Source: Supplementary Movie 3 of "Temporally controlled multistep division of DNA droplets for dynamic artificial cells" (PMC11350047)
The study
The authors make liquid droplets from Y-shaped DNA nanostructures in a test-tube system without living cells. Two kinds, Y_A and Y_B, do not bind each other directly but are crosslinked by two DNA linkers (90% and 10% of the linker). Single-stranded trigger DNAs can cleave the linkers. Triggers for the minor linker are first blocked by inhibitor RNAs, which the enzyme RNase H degrades. The authors test how this chemistry affects the droplets.

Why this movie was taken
It is one of a series varying RNase H or inhibitor RNA. Here RNase H is 5.0 × 10⁻² U/µL, the highest of three doses, and inhibitor RNA is 1.5 times its trigger. Trigger mixture was added to the droplets, observed at 60 °C. Green: Y_A (6-FAM); blue: Y_B (Alexa 405). Single confocal view; frames about 1 min apart, printed clock 2:35 to 45:39 (min:s; its zero point is not stated). Scale bar 20 µm.

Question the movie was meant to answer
Does the arrangement of the two DNA components in the droplets change over time under this condition and, if so, when and how?

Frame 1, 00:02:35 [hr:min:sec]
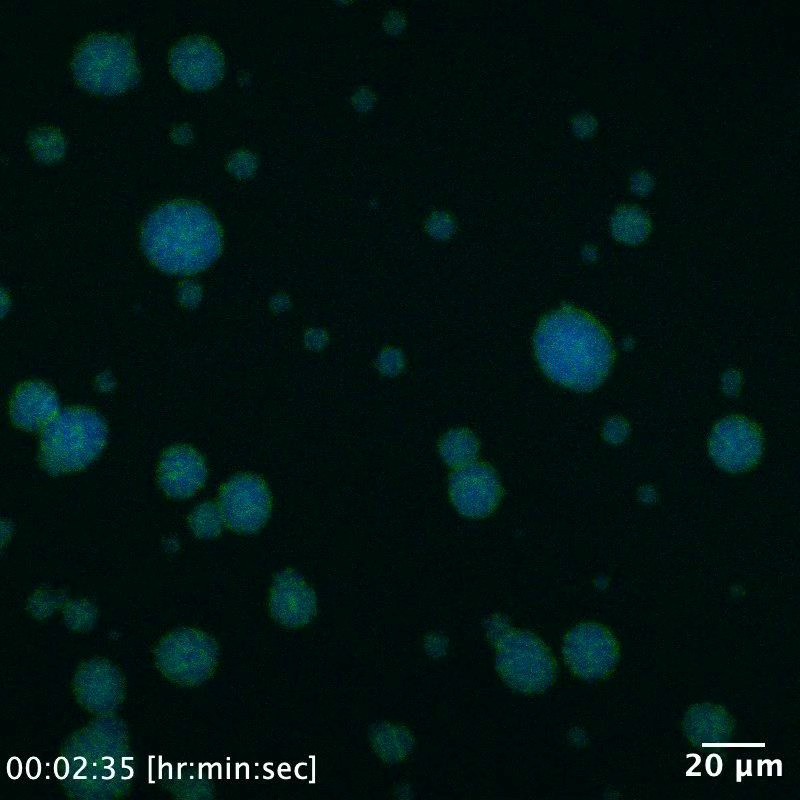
These droplets are cell-free condensates of Y-shaped DNA nanostructures, probably held together by short sticky ends that keep pairing and unpairing at 60 °C, so the network stays cohesive yet flows. Y_A and Y_B do not bind each other directly; two DNA linkers, one making up 90% and the other 10%, hold them in a single mixed phase. Trigger strands cleave these linkers, but the minor linker's triggers start out blocked by inhibitor RNA. RNase H degrades RNA paired with DNA, so it should act as a timer: the more enzyme, the sooner the triggers are freed and the last crosslinks lost. The experiment asks whether, at the highest dose, Y_A and Y_B then rearrange, and when.

For now the two components still share the same droplets, with Y_A and Y_B signals overlapping through most of each one. The mixing is not perfectly even: the outermost micrometre of nearly every droplet is about 1.5 times richer in Y_A relative to Y_B than its core, on all sides, so this is not just a shift between the channels. Y_A therefore probably already prefers the surface, either from the start or as early demixing while the major linker is cut; the faint internal patches are close to noise. Several droplets touch, and a few are elongated or lobed, consistent with slow, viscous fusion. Nothing has separated into distinct Y_A and Y_B bodies.

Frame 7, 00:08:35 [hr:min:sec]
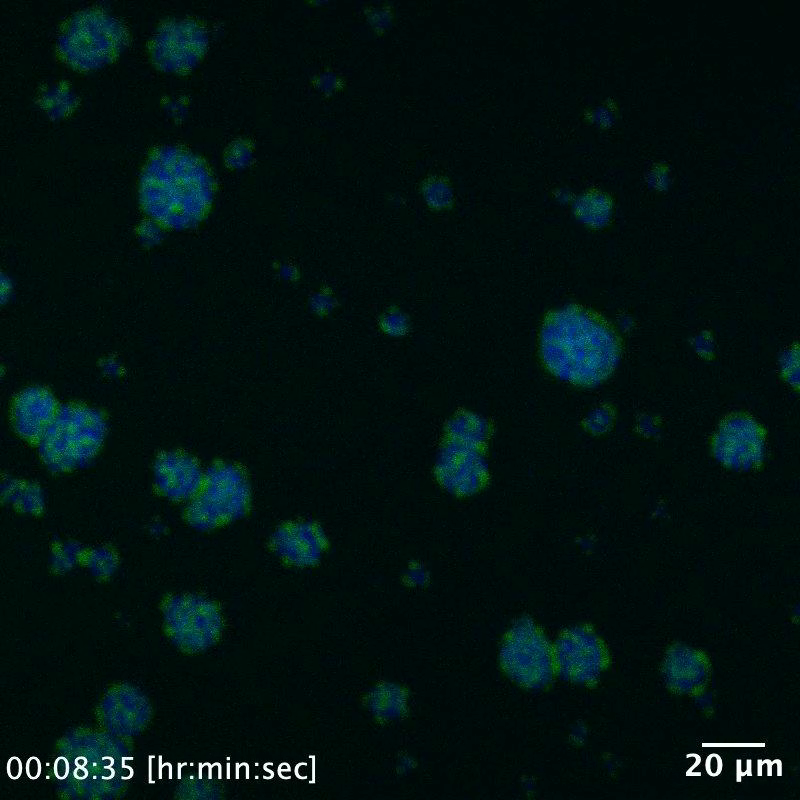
Y_A and Y_B are now demixing inside every well-resolved droplet, as expected once enough crosslinks are cut that each component binds mainly its own kind. Faint mottling strengthens from about 4:35 to 5:35, and by 8:35 distinct micrometre-scale Y_A-rich and Y_B-rich domains are interspersed through the larger droplets. This supports the earlier hint of early demixing. Domains arising throughout a droplet almost at once suggest spinodal-like separation rather than a few nucleation sites. Smaller droplets demix first, which could reflect faster trigger entry. Size is not the whole story, though: of the two largest droplets, both about 27 µm across, the upper-left one is already clearly patterned while the right-hand one still looks more blended.

Y_A collects as bumps at the surface, roughening once-smooth outlines, and the smallest droplets become Y_B-rich centres studded with a few Y_A patches. The two components nonetheless stay attached. Probably the still-intact minor linker bridges their interfaces, though incomplete major-linker cleavage or slow, viscous coarsening could also hold the pattern; the frames cannot show whether RNase H has freed the remaining triggers.

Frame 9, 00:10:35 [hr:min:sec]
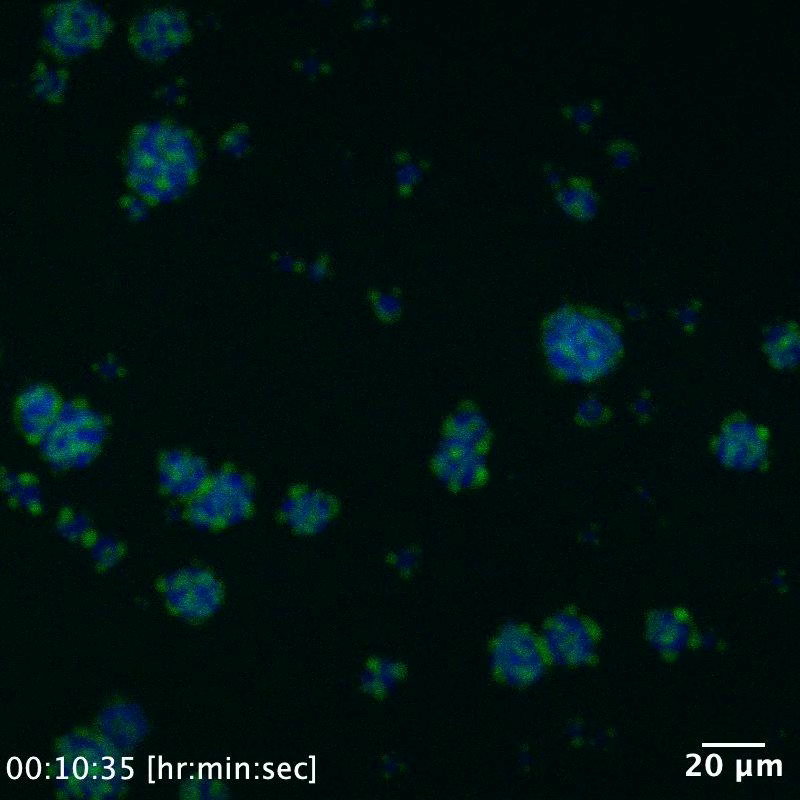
The demixed domains are coarsening, and Y_A is beading up on the droplet surfaces. Domains inside the larger droplets have become fewer, broader and more sharply separated, as expected when small patches merge to reduce Y_A/Y_B interface. Surface Y_A now stands out as rounded buds rather than a thin rim, so the contact between the two phases is probably narrowing as crosslinks are lost, although buds could also round up simply by growing.

Small droplets are ahead: several that were compact at 8:35 are now a Y_B centre carrying two to four discrete Y_A beads, probably because triggers reach all of their volume quickly and material has less distance to flow. The largest droplet still lags but now shows clearer internal domains, so it is delayed rather than resistant. In the lower-left pair, a Y_A bead links two Y_B bodies, showing that the phases still adhere. No clear detachment is visible, so enough minor linker probably survives to hold them together.

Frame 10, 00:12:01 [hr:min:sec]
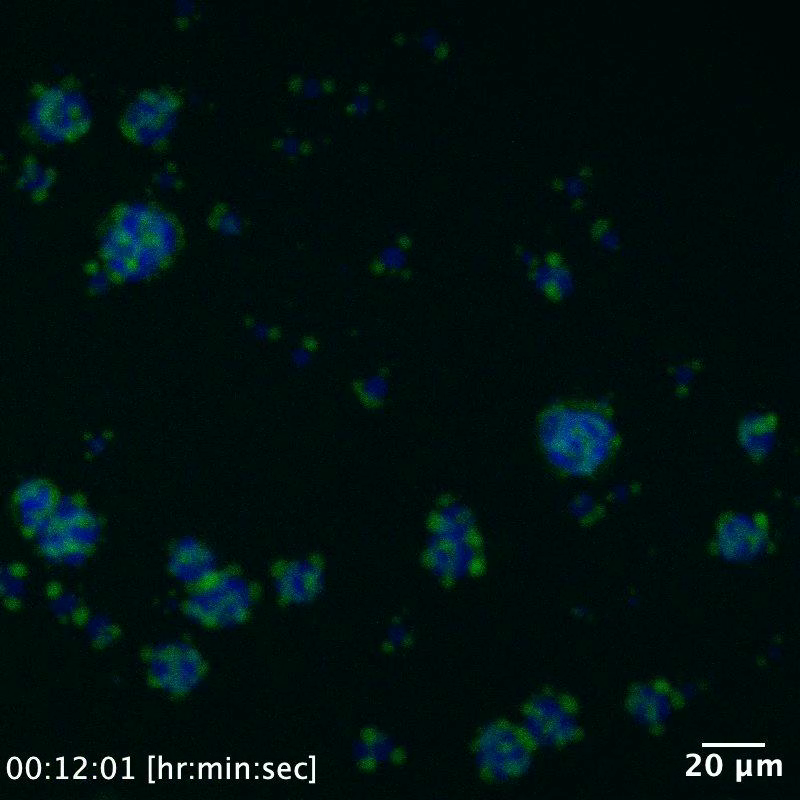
Y_A and Y_B are now losing contact, most obviously in the small droplets, where Y_A has pulled into rounded beads joined to a compact Y_B centre by narrow necks or point-like contacts. A few beads show dark gaps, and one near the top edge sits several micrometres from its Y_B body. These may be the first detachments, though a single confocal plane could miss a bridge above or below. Shrinking contact suggests falling Y_A/Y_B adhesion, probably because RNase H has freed minor-linker triggers, although continued major-linker cleavage could contribute.

Larger droplets are still coarsening: their surface Y_A protrudes further, while Y_A-rich regions remain trapped inside. The right-hand large droplet has broader, curved internal bands and a thicker Y_A rim but remains the most blended, about three minutes behind the equally large droplet at upper left, so something besides size slows it. In the lower-left pair, a Y_A bead still lies between the two Y_B bodies, but they look less tightly joined. The whole field jumped together by nearly 30 µm, most likely a stage move, so that displacement is not separation.

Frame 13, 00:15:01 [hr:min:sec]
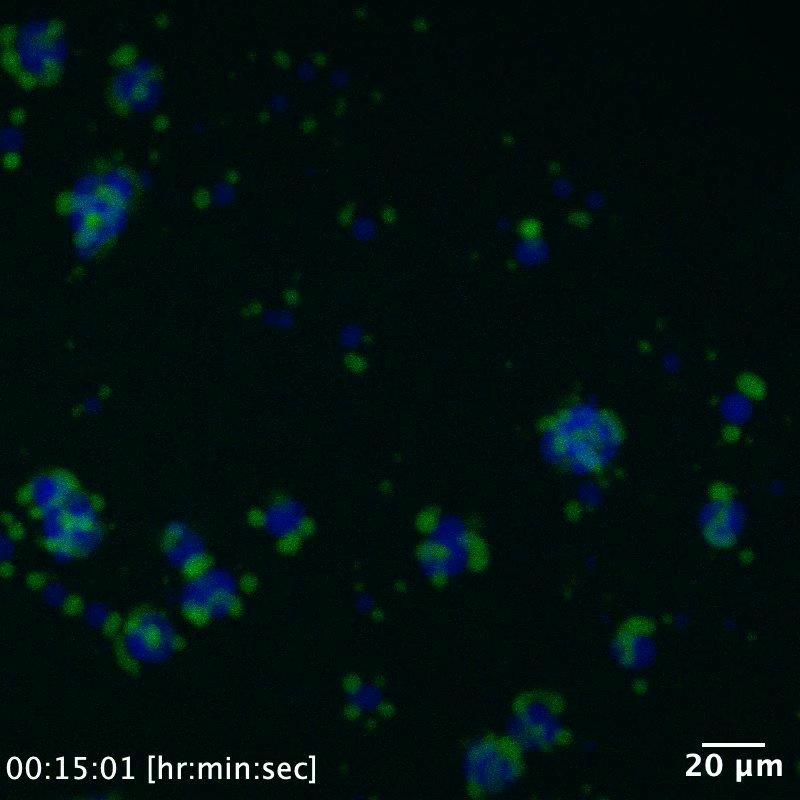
Y_A and Y_B are now detaching from each other, starting with the smallest droplets. Several near the top have broken into scattered, rounded single-component bodies with dark gaps that widen over successive minutes, so the tentative detachments at 12:01 now look real. Loss of adhesion this complete suggests the minor linker is being cut too, as expected if RNase H has freed its triggers, although the frames show only the outcome.

Self-binding survives: each freed body stays compact, and two Y_B bodies from neighbouring small droplets have come together left of centre. A small Y_B body also appears to join the large upper-left droplet as a tapered tip, leaving its Y_A bead behind.

Mid-sized droplets are clearing Y_A from their interiors into fewer, larger surface lobes, some nearly spherical and barely touching Y_B. The largest droplet is only now budding clearly, and Y_A still bridges the lower-left pair, so separation remains size-dependent and incomplete.

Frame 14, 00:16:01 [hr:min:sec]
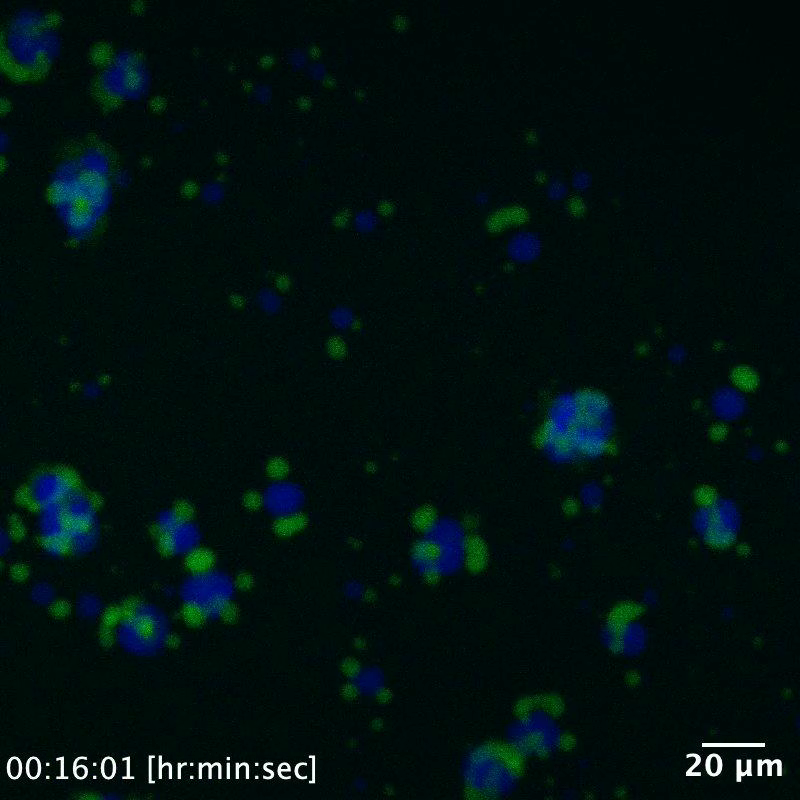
Detachment has now reached the mid-sized droplets, while bodies of the same kind fuse. In one left of the lower centre, Y_B has become a smooth, rounded body with separate Y_A beads around it, and two neighbouring beads have apparently merged into an elongated one. In the upper right, a large Y_A bead that was pressed against Y_B now lies apart as an elongated body, probably still relaxing after a fusion, and Y_B has rounded up. The paired Y_B bodies left of centre have become one round body within a minute, confirming that their contact led to fusion.

So Y_A/Y_B adhesion is being lost while each component stays cohesive and fluid, as expected if the crosslinks are cut and the sticky ends spared. That fits continuing minor-linker cleavage, though the linkers themselves are not visible. The largest droplets still trap Y_A inside, in broader domains, so separation remains incomplete. In the lower-left pair, the Y_A bead that had bridged the two Y_B bodies has come away from one of them, leaving a gap of about 2 µm.

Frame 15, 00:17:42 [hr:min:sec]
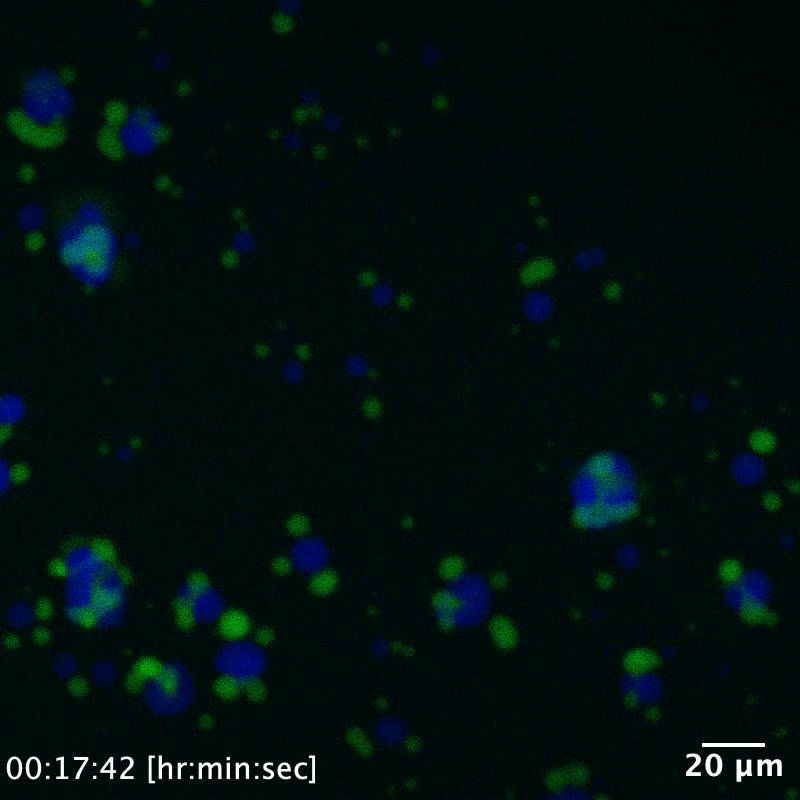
Separation is advancing in the mid-sized droplets, while each component keeps fusing and rounding up with its own kind. In the lower-centre droplet, a large Y_A lobe that was pressed against Y_B now sits apart across a dark gap. At upper left, Y_B has rounded up and largely cleared of Y_A, leaving a Y_A crescent along its edge. In one lower-left droplet, the enclosed Y_A patch now appears continuous with the outer Y_A lobe, suggesting a route by which trapped Y_A drains outward.

Two small Y_B bodies at upper right have become one elongated body, and earlier elongated Y_A bodies have shortened over the same 100 seconds. Self-binding therefore remains fluid, with surface tension driving relaxation against viscosity.

The largest droplets have coarsened into fewer, broader domains but still overlap in places, which could be residual linker or domains stacked in depth. In the lower-left pair, the Y_A bead stays close to one Y_B body and about 2 µm clear of the other; closeness alone no longer proves adhesion.

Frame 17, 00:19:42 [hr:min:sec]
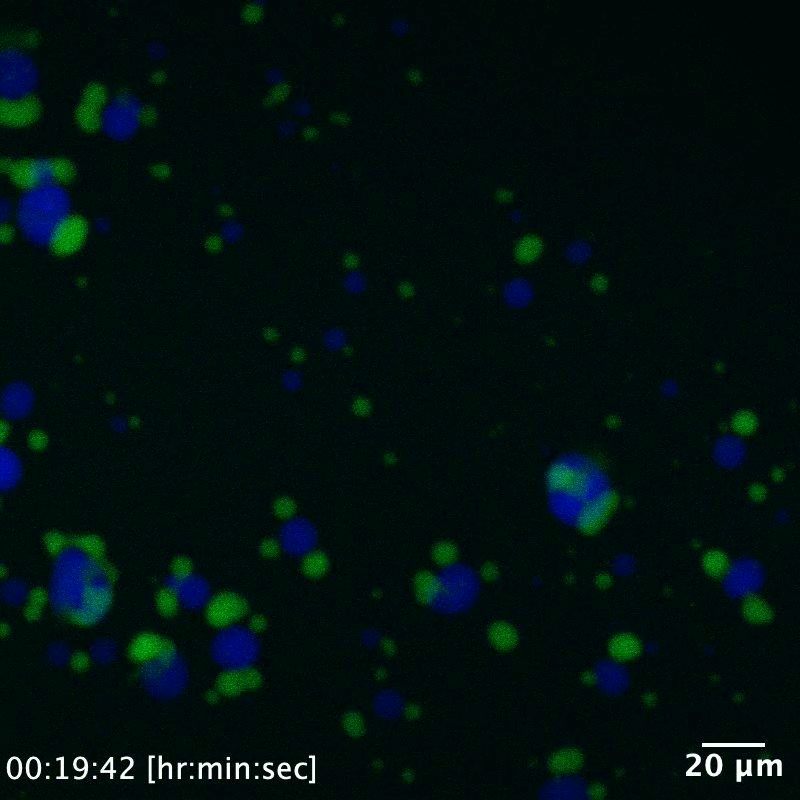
Even the large droplets are now resolving into single-component bodies. At upper left, the broad Y_A/Y_B overlap disappears within about a minute, leaving a rounded Y_B body with a sharp Y_A lobe on one side and Y_A beads at the other end. So fast a switch probably includes the droplet turning over, so its overlap was at least partly domains stacked in depth, rather than material still crosslinked into a mixed phase.

Trapped Y_A is also leaving. In a lower-left droplet the inner patch has mostly joined the outer lobe as one cap, supporting the drainage route suggested earlier. At lower right, Y_B has cleared its interior, with Y_A pushed to two sides.

Same-kind fusion continues: neighbouring Y_A beads merge into elongated bodies, while the elongated Y_B body at upper right rounds up. The remaining large droplets hold fewer domains but still overlap, and many bodies still touch, perhaps through residual linker or slow diffusion.

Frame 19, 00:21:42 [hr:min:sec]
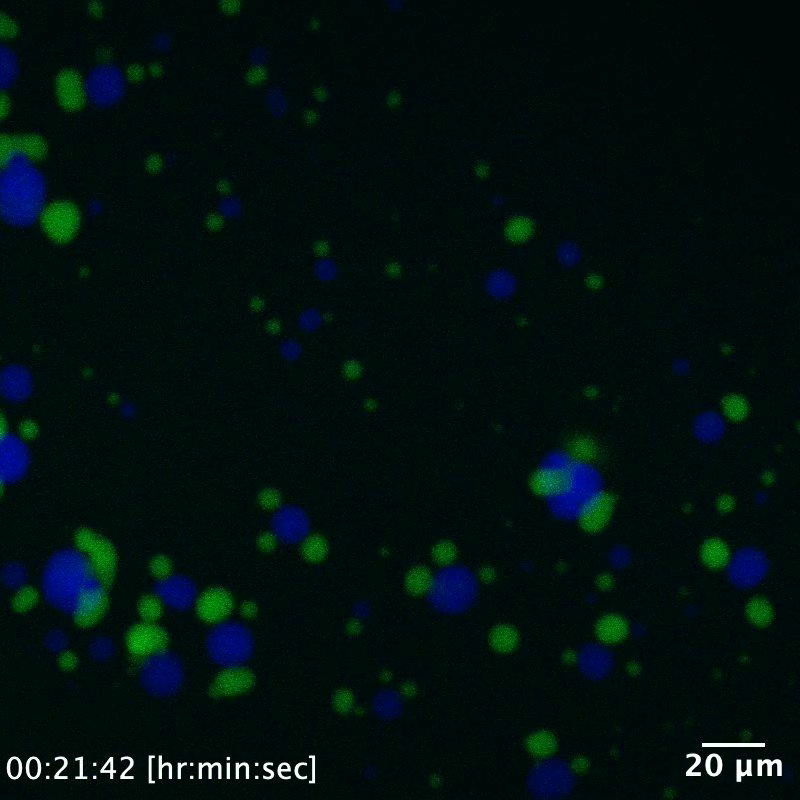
Almost all of the field is now single-component bodies, and the last large droplets are expelling their Y_A. In the upper-left droplet, the Y_A lobe that overlapped Y_B rounds up and keeps only a narrow contact. The lower-left cap becomes a bead resting on Y_B. At far lower left, overlap shrinks as surface Y_A patches join into one long band. In the largest right-hand droplet, a trapped Y_A domain now bulges through the edge, though some overlap remains there. Across the field, the area shared by both components has halved in two minutes, to about 5%.

Bodies that were only touching or close are also moving apart: in the lower-left pair, the gap between the Y_A bead and one Y_B body widens to about 5 µm, and a Y_A bead at far right has left its Y_B neighbour. Both fit nearly complete linker cleavage, with diffusion or flow then carrying the bodies apart. Self-binding persists, since two small Y_B bodies near the top touch and then become one elongated body, and merged Y_A beads shorten.

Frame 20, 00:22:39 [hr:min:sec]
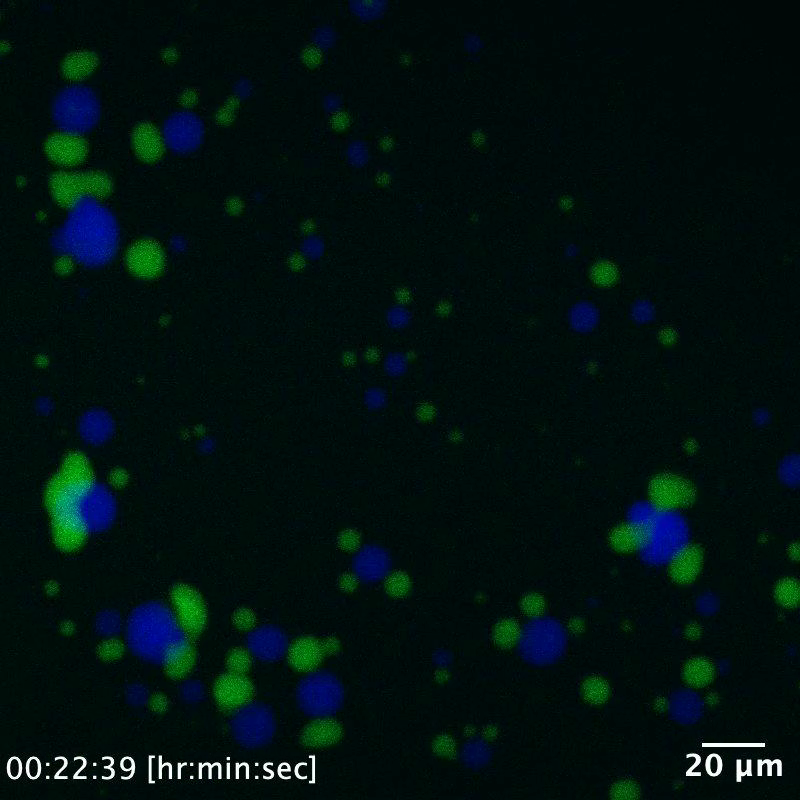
Both components are now mostly finishing off earlier steps: Y_A is leaving the last mixed-looking droplets, and same-kind bodies are fusing. In the largest right-hand droplet, the Y_A domain that was breaking through the edge has moved outward and overlaps Y_B much less, so three Y_A lobes now flank a Y_B core. One lobe has also brightened and sharpened, probably by rotating into the confocal plane, so part of the apparent clearing may be reorientation.

The long Y_A band on the far-lower-left droplet has drawn into a bean-shaped lobe and a smaller one, still joined by a thin Y_A connection, so surface tension is gathering the band into rounder parts without breaking it. Elsewhere, two small Y_A beads near the top left have merged into an elongated body, and another is necking into a larger neighbour. The small elongated Y_B body near the top has rounded up, so self-binding remains fluid.

A jump of the imaged field reveals another large droplet at the left with broad Y_A/Y_B overlap, either stacked bodies or delayed separation.

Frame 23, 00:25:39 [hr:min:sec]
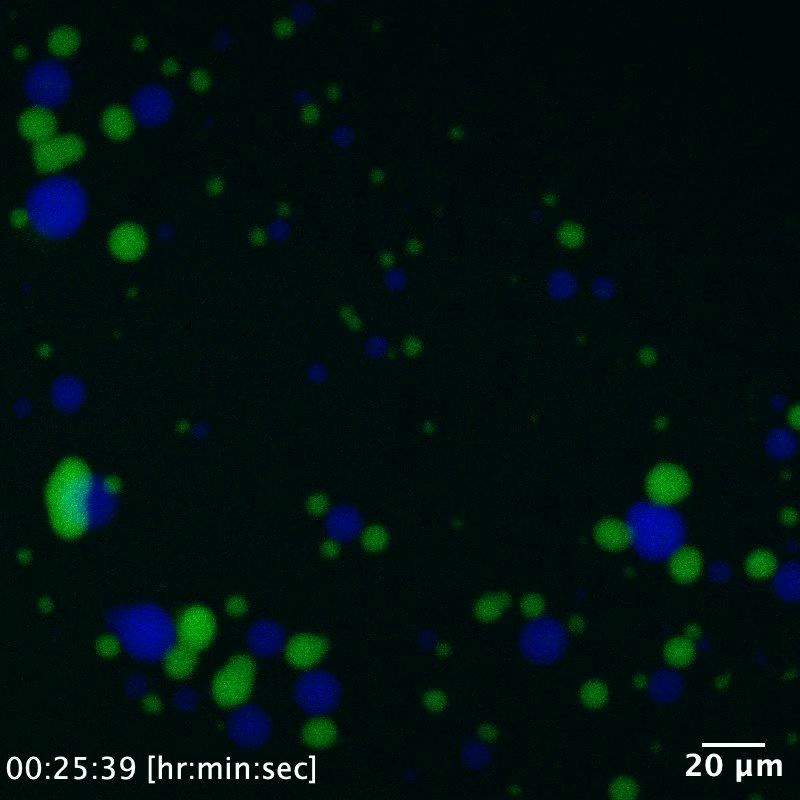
Y_A and Y_B have now nearly finished separating, and surface tension is the main force reshaping them. In the upper-left droplet, the pointed, lobed Y_B body relaxes into a sphere, and the Y_A bar that capped it comes away across a dark gap. The largest right-hand droplet becomes a round Y_B core touched by three rounded Y_A beads, with only slight overlap left at one. With crosslinks probably almost all cut, unlike bodies can touch without mixing, because their sticky ends do not match.

Like bodies still fuse: two Y_A beads in the lower-left cluster form a pear shape, two small central ones become a short rod, and a small Y_B body joins the far-lower-left Y_B as a tapered tip. Small bodies round up within minutes, while the upper-left bar remains elongated, as expected if viscous relaxation slows with size.

The exception is the large left droplet, where Y_A smooths into one bean but still overlaps Y_B broadly, probably stacked in depth, though residual linker is possible.

